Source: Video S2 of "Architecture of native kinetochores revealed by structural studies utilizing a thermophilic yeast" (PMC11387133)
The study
The authors purify native kinetochores from the thermophilic budding yeast Kluyveromyces marxianus, by pulling down the tagged kinetochore protein Dsn1 from benomyl-treated cells, and examine the isolated particles by electron microscopy, cryo-electron tomography and atomic force microscopy (AFM).

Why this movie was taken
Slow AFM scans give static views of particles, so the same sample was imaged by high-speed AFM. Particles lie on mica in buffer (BRB80 with 5 mM MgCl2), scanned in tapping mode in liquid. There are no cells and no fluorescent label: colour is height above the surface, dark (low) to light (high); the related figure uses 0 to 10 nm. That figure gives about 1 s per scan; the text and methods give different line rates (100 Hz and about 10 Hz). Playback timing and the movie's scale are not stated. Particle parts are not labelled in the frames.

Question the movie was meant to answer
Does the shape of an individual isolated kinetochore particle change over time, and if so, where and how?

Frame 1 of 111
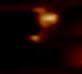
A kinetochore is the protein assembly that ties a chromosome to a spindle microtubule. In budding yeast, inner proteins hold the centromeric nucleosome, the Mis12/MIND complex (which contains Dsn1, the purification handle) links them outward, and several copies of the rod-like Ndc80 complex reach out to grip the microtubule with globular heads. Other work shows that Ndc80's long coiled coil has a flexible kink, so a working kinetochore should combine a sturdy core with movable arms, able to hold on while microtubule tips grow and shrink. Here one particle sits on mica without a spindle, and repeated scanning tests which of its parts can move by themselves.

At the start, the particle appears extended and uneven. Most of its protein is massed in one tall, broad body, with a lower lobe projecting from one side. On another side, a smaller globular domain stands apart, and a faint, low strand seems to connect it to the body. That arrangement would suit a core with a thin linker ending in a compact domain, possibly Ndc80 heads, but height alone cannot identify proteins. The small domain could also be a separate fragment lying nearby; whether it stays tethered as it moves will help decide. One scan cannot yet show flexibility.

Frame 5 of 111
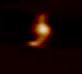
The particle is rearranging within a few scans, and its main mass changes shape while its parts stay together. The broad body first becomes a lower, elongated block. It then gathers into a tall, compact globule, leaving a short stalk on the side away from the small domain. The small domain holds its place between the last two distinct scans while the globule sits nearer to it, so this is a change of internal shape, not just drift of the whole particle.

The strand between them now stands out as a continuous, curved arm ending in the small domain. That favours a tethered part of the particle over a loose fragment, the question left open earlier. A flexible, coiled-coil-like linker could allow this, though its identity remains a guess.

No motor or microtubule is needed: thermal motion and changing contact with mica could move protein up or along the surface. The tapping tip may also push it, and the height change could partly reflect scan-to-scan levelling.

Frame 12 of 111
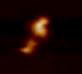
The particle opens out: its outer domain moves away from the main body, and the body itself then begins to split into lobes. The outward step is abrupt. Within one scan the distance from body to small domain grows by about two thirds, mostly because the domain itself jumps outward, as if the arm had straightened. The domain is drawn out along the scan lines just then, so the tip may have pushed it. In the next scan it swings back by about 10 degrees at nearly the same distance while the body hardly moves, and only then comes to rest. Drift of the whole particle cannot explain either step; a domain pivoting on a tether could, and so could one released after being dragged.

The body changes more gradually. The stalk merges into a broader mass, and a notch deepens on the side away from the arm until two lobes curve around it. This probably reflects subcomplexes shifting or spreading apart, with no sign that they detach.

The arm now shows as a thicker outer segment with only a faint link to the body. That stretch may be a thin linker lying low or moving too fast to image. The steady separation after the jump fits a tether, but independent sticking to mica could look similar, so attachment is not yet certain.

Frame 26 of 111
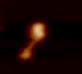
The particle holds its extended form while its core flexes. The two lobes flanking the notch part and close more than once, and by now the notch has almost filled, leaving a compact block. The earlier note read this as the start of a split, but a reversible opening fits better, probably subcomplexes shifting around contacts that hold. Protein tilting out of the plane, or the tip tracing the notch less well, could look similar.

The arm changes differently. Its outer segment, thick at first, narrows as the end domain becomes more compact, and a thin, nearly straight strand now runs unbroken to the core. The link had faded and partly returned in between, so its gaps probably reflect a low or fast-moving linker rather than a break. That strengthens the case for a tether.

Core and end domain shift the same way with nearly constant spacing, which fits a connected particle, though stage drift would carry both along too. A slender linker with a compact end still suits Ndc80, but remains unproven.

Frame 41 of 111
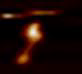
The core opens again at the same place, as if its two lobes hinge on a shared base. The compact block reopens abruptly into a notched form, and the notch then stays, varying in depth, through the later scans. Meanwhile the tallest protein, first spread across the block, gathers where the lobes join. Perhaps subcomplexes swing around a stable junction and pile protein there, although tilting of the core could give the same profile. Return to the same shape supports reversible flexing over progressive breakup.

The arm now stays continuous in every scan, and the spacing between core and end domain changes little. The end domain itself turns and changes outline, from flattened to oval, so it seems to pivot on its linker while remaining held near one site. This makes a loose neighbour less likely, though mica contact may also restrain it.

The streaks beyond the core appear in just a few scan lines, so they are probably loose material caught by the tip rather than a new arm.

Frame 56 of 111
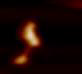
The core unfolds from a notched, compact form into a long, gently bent rod, as if the hinge between its lobes opens wider than before. The lobe nearer the arm first juts outward, then in one abrupt step swings toward the end domain, turning the notch into a shallow bend. The core lengthens by about a fifth in that step and by some 40% over these scans. Every later scan here keeps the open rod, so the core has probably settled into another arrangement held by internal contacts or by mica. Its tallest protein dips for two scans and then recovers, while the end domain shows no matching dip, so height offset alone is unlikely; the core may flatten or roll briefly without losing mass from its junction.

The exposed arm shortens mainly because the swinging lobe reaches along it; core and end domain stay at similar spacing, so the linker itself need not contract. The end domain reorients again, then shifts sideways with the core, consistent with a tether or with drift.

A scan-line streak crossed the core before it opened, but the notched form survived the next scan, so a direct tip push is possible but unproven.

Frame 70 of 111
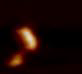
The core keeps flexing, and now bends the other way. Its long rod first straightens, then the end far from the arm folds over to the side facing the end domain, so a rod that was hollow on the old notch side becomes hollow on the arm side. The far end unbends over the next two scans until it stands upright, then folds over again. It turns through more than 40 degrees between its extremes, while the end nearest the arm changes direction by only about 10, so the movement probably comes from a flexible region within the core rather than rotation of the whole particle. The core never returns to its notched, compact form, so the unfolded arrangement holds, but it is a bendable rod that seems to move between shapes separated by small energy barriers.

The bent core also looks shorter, perhaps because its far end folds or tilts. A tall streak passes beyond that end just before the first swing, and the swung end is drawn out along the scan lines, so a tip push is possible. The later reversals have no such streak.

The end domain changes outline and creeps outward, away from the line of the core, by about 10 degrees. The linker stays visible throughout, so core and arm can rearrange without breaking it.

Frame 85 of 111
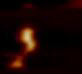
The core redistributes its protein into two unequal lobes joined by a waist, which now gives the flexible region inferred earlier a visible place. Its bent far end first swings upright, then protein gathers there into a tall, broad lobe while the end nearest the arm narrows. Later the waist deepens, leaving the lobes offset in a shallow S. Scan lines ripple across the waist as it forms, so it may be moving during the scan, though unstable tip contact could look the same. Probably two groups of subcomplexes shift around a thin connection; whether this is the earlier hinge is unclear.

Meanwhile the end domain swings on its linker. Over three scans it skews, stretches along the arm and moves toward the line of the core, turning the arm by about 15 degrees, then swings most of the way back and becomes compact. In the first of these steps the core stays in place, so common drift cannot explain it. The linker persists throughout, which supports a flexible tether, though tip drag could contribute.

Separate material appears at the field edge after the far lobe has formed, so it did not trigger that change. Core and end domain both look lower in the last scan, so that drop probably reflects a scan-wide height offset.

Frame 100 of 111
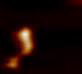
The core partly reverses its two-lobed shape: the waist fills and the lobes merge into a tapered rod with a slight bend. Protein first stands tallest in the far lobe, then more height returns along the segment nearer the arm. The notch on the arm side shallows, deepens again and then shallows once more without quite closing, so the lobes probably shift around a connection that holds rather than pulling apart. Tilting of the core could give a similar profile.

The end domain changes from a low, flattened form to a rounded one, stretches obliquely along the arm, then becomes compact and narrow. The linker stays visible throughout and the spacing changes little. Core and end domain move the same way, but the end domain goes about twice as far, so the arm continues its outward swing and is back near its earlier outer position. Drift may carry both, but it cannot account for the difference; a pivoting tether can.

Core and end domain regained height together in the first new scan, which fits a height offset between scans rather than protein moving into either part.

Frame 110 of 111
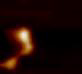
The core is bending again while its outer arm pivots. Protein gathers into a tall, broad lobe at the far end, and the segment nearer the arm becomes lower and narrower, so the tapered rod ends as an elbow more deeply hollow on the arm side. The waist is partly re-forming, which supports repeated flexing around a lasting connection, though tilting could contribute.

The end domain first swings toward the line of the core, turns oblique, then swings abruptly back outward by about 6 degrees in one scan. The core barely moves during either swing, so common drift cannot explain them. The linker changes angle with the domain and stays visible, so this repeats the earlier swings at nearly unchanged spacing and strengthens the case for a flexible tether. Thermal motion is probably enough to drive this, but the domain's new low tail follows the scan direction and reaches the field edge, so tip drag is possible and its final outline is incomplete.

Over these scans the particle has kept its parts while their arrangement changed, as expected of a holding structure with movable joints. Whether the arm is Ndc80 remains unproven.

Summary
A kinetochore links chromosome to microtubule, so it needs parts that hold together while moving. This isolated particle behaves that way without a spindle: a large core keeps its parts while rearranging, and a thin linker appears to tether a small end domain. Times are frame numbers, because playback timing is unstated; the 111 frames hold about 53 distinct scans.

The core goes from a broad mass (frame 1) to a compact globule (5), then opens around a notch while the end domain jumps outward (by 12). The notch nearly fills by 26 and reopens by 41. Between 45 and 47 the core unfolds into a longer rod, about 40% longer by 56 than at 41, and it does not return to the compact form. The rod bends the other way (by 70), forms two lobes joined by a waist (85), partly merges them (100) and ends as an elbow (110). From 12 onward, core and end domain keep their spacing to roughly 10%, while the end domain repeatedly swings (70–77 inward, back outward by 96, and again at 100–110). Thermal motion probably drives these changes, with possible help from the tip.

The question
Yes, the particle's shape changes over time, and the movie shows this clearly for one particle. The core changes most: reversible changes (notch at 12, 26, 41; bend at 64–70; waist at 85–110) are overlaid on one lasting opening (45–47). The end domain pivots several times while the core hardly moves (7–9, 70–72, 100–102, 106–108), which common drift cannot explain. The reversals favour flexing over steady breakup, but the lasting opening may be slow spreading on mica. Another particle in this study (movie 1) also opens from a compact body into two masses joined by a thin strand, then keeps stretching and becomes patchy, so spreading or tip damage is a real concern.

How it changes is only partly answered. Bending around flexible regions fits best, but tilting, mica contact and tip pushing remain possible. A scale bar flashes up at frame 29 without a stated length (the core-to-end spacing is about three bars), so without labels, calibrated scale or confirmed timing the movie cannot identify proteins or give rates.

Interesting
1. The core end far from the arm changes direction by more than 40 degrees at 64–70 while the near end changes by about 10, and a waist forms by 85 and partly re-forms by 110. This could mean two groups of subcomplexes share one flexible junction. Moderately sure of the asymmetry, unsure of a single hinge. Test: track bend positions in many particles at different tapping forces.

2. After 12, the spacing stays nearly constant while the end domain pivots by up to about 15 degrees. The linker may be stiff along its length but jointed at its ends, or mica may restrain the domain. Isolated yeast Ndc80 flips into a tightly bent form, which binding to MIND suppresses [PMC6516834]; an arm that never folds back would fit MIND-bound Ndc80, if it is Ndc80. Low to moderate confidence. Test: measure spacing and angle on less adhesive surfaces and in particles lacking MIND contact.

3. Only one arm is evident, although budding yeast kinetochores carry several Ndc80 complexes. The others may be bundled, folded into the core, too fast to image, or lost; or this arm may not be Ndc80. K. marxianus preparations contain doublet particles, about 40% falling to 20% after nuclease, suggesting DNA tethers [PMC12226651], so the linker could even be DNA holding a small second piece. Low confidence. Test: tag Ndc80 with a bulky marker and add nuclease or a site-specific protease while imaging.

